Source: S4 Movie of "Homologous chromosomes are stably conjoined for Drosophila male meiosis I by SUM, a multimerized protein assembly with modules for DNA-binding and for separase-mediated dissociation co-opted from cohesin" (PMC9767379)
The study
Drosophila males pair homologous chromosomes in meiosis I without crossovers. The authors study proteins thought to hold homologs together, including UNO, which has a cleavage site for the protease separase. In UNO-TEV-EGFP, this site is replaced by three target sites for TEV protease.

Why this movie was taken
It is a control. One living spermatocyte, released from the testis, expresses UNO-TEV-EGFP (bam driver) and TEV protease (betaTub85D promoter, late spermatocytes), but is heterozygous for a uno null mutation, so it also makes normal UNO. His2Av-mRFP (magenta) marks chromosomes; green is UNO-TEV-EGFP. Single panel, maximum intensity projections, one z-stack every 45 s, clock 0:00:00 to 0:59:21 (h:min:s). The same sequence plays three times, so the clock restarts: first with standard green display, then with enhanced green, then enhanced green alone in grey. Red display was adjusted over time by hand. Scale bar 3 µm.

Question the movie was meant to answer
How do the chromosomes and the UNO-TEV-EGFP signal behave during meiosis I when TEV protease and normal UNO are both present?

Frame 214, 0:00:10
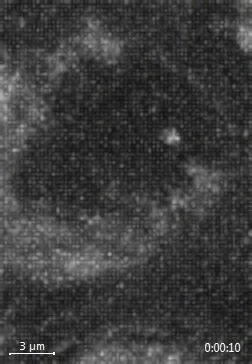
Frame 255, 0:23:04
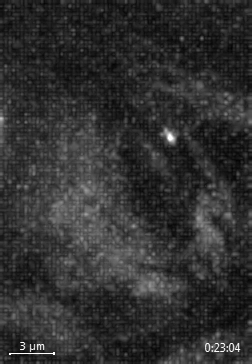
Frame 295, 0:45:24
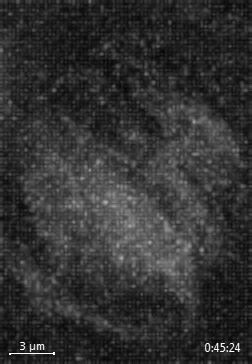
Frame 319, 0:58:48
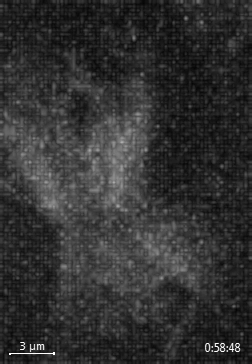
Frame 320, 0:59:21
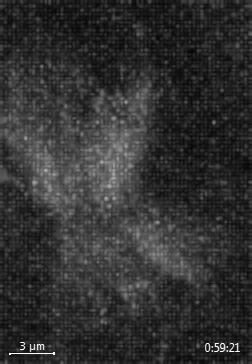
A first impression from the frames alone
A TEV-sensitive UNO pool lasts about 38 min, then collapses in 1-2 min, as if its fate were set by normal UNO. Seen: the UNO-TEV-EGFP focus is distinct at 0:38:08, about a third as bright at 0:38:42, and undetectable by 0:39:15. No daughter foci appear, while a neighbouring cell's spot persists. This UNO lacks the separase site, and my earlier notes record that the uno-null companion without TEV keeps its focus through attempted anaphase. Inference: tagged and normal UNO may form mixed assemblies in which cutting the normal subunits scatters the rest, and TEV-cut tagged pieces may be held in place by normal UNO until then. This would mean UNO works as a multimer rather than as independent links.

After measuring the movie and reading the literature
Leftover linker protein vanishes as chromosomes part
In one filmed fly cell, a weak remnant of an enzyme-cut chromosome-linking protein stayed at the X-Y junction and then disappeared within about a minute and a half as the chromosomes began to part; the source paper already shows this cell and reads it in the same general way.

The tests that would settle cause are missing: no heterozygote without TEV, no separase removal in this genotype, and no measure of how much of the dot is cut. The nearest published test speaks against half of the proposed mechanism. What follows rests on one cell.

UNO helps hold homologous chromosomes together in fly spermatocytes until separase cuts it. Here a version cut by TEV instead is made alongside TEV and normal UNO. A weak green dot stays at the X-Y pairing site and then goes. With repeated frames removed, its peak is 147, 122, 46 and 47 at 36:45, 37:30, 38:15 and 39:00, against later noise maxima of 40-59. About two thirds goes in one 45 s step; by 39:00 it is undetectable. The other display passes agree. Cytoplasmic green and chromatin sharpness are steady. No clear daughter dots follow. Against the note, frame 282 repeats 281, and the edge-cropped neighbour spot dimmed at the same moment, so it is no control.

In one S2 cell, with neither normal UNO nor TEV, the dot stays to the end, dimming by roughly a quarter as chromatin stretches. In one S3 cell, with TEV but no normal UNO, no dot is seen. These agree with the remnant depending on normal UNO.

The source paper reports this. S7D Fig shows the same cell with the dot at 33:00 and not at 35:30; the Results describe it and call it consistent with multimerized assemblies, citing UNO fragments that persist only beside normal UNO.

That cut pieces are held by normal UNO is well supported but inferred. That cutting normal UNO scatters intact tagged UNO is disfavoured: non-cleavable UNO beside normal UNO kept its strong X-Y dot (PMC7529252). A small intact minority, or TEV finishing its work late, is not excluded.

One detail could be counted in more cells. The lobes flanking the dot move from 28 to 64 px apart between 39:00 and 39:45, while the autosomal rod stays continuous to at least 41:15. X-Y splitting is normally delayed. However, total chromatin length jumps in the same step, lobe identity is inferred and the view is projected, so this is a weak lead.

Overall: confirmed in one cell, already in the source paper, with only the 45 s trace added.

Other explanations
1. Intact UNO-TEV-EGFP in mixed assemblies scatters when separase cuts its normal partners (the reader's first clause). About 15%. Nearest test came out against it: non-cleavable UNO-nc-EGFP in uno+ kept its strong X-Y dot through M I exit, and X-Y failed to separate (20 spermatocytes from five movies scored for separation; PMC7529252). A small uncut minority among mostly normal UNO is not excluded; that transgene had no TEV and gave a strong dot.
2. Normal UNO shields intact UNO-TEV from TEV, and TEV finishes when assemblies open. About 10%. No direct evidence either way.
3. TEV alone happens to finish at this moment. Under 5%. Loss coincides with anaphase onset, and no steady fall to zero precedes it, though the dot is lower in the last few acquisitions.
4. Focus, bleaching or display. Under 3%. Cytoplasm and sharpness are steady. The neighbour spot dimming at the same moment is the one sign for it; that spot is cropped and later partly returns, while this dot does not.

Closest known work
PMC9767379 (source, opened): same cell, same loss, same multimer reading. Left as new: only my 45 s intensity trace.
PMC7529252 (opened; 2020): nearest other paper. UNO-EGFP, also in uno+, leaves the X-Y dot at M I exit in a separase-dependent way, reaching background in about nine minutes on average. Non-cleavable UNO in uno+ keeps its dot. Differs: bright dot, no TEV. It also describes delayed X-Y splitting.
PMC4847790 (opened in passages): separase needed for bivalent splitting; no TEV or mixed pool.
PMC7529219 (opened in passages): commentary, mechanism left open.
PMC2258333 (search result only): TEV-cleavable Rad21 in flies.

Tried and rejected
Neighbour spot as control: rejected, edge-cropped and dim at the same time points. Daughter foci: none clearly above control. Defocus, bleaching, repeated frames: do not explain the loss. Reading <=90 s as faster than the published nine minutes: rejected, since a dim dot reaches the noise floor after losing only about 60%. X-Y parting before autosomes: measured on request, order seen in 1 cell but confounded by simultaneous chromatin elongation, so probability lowered. Brightness comparison across movies: not done, displays differ. S1: different variant, extra foci.

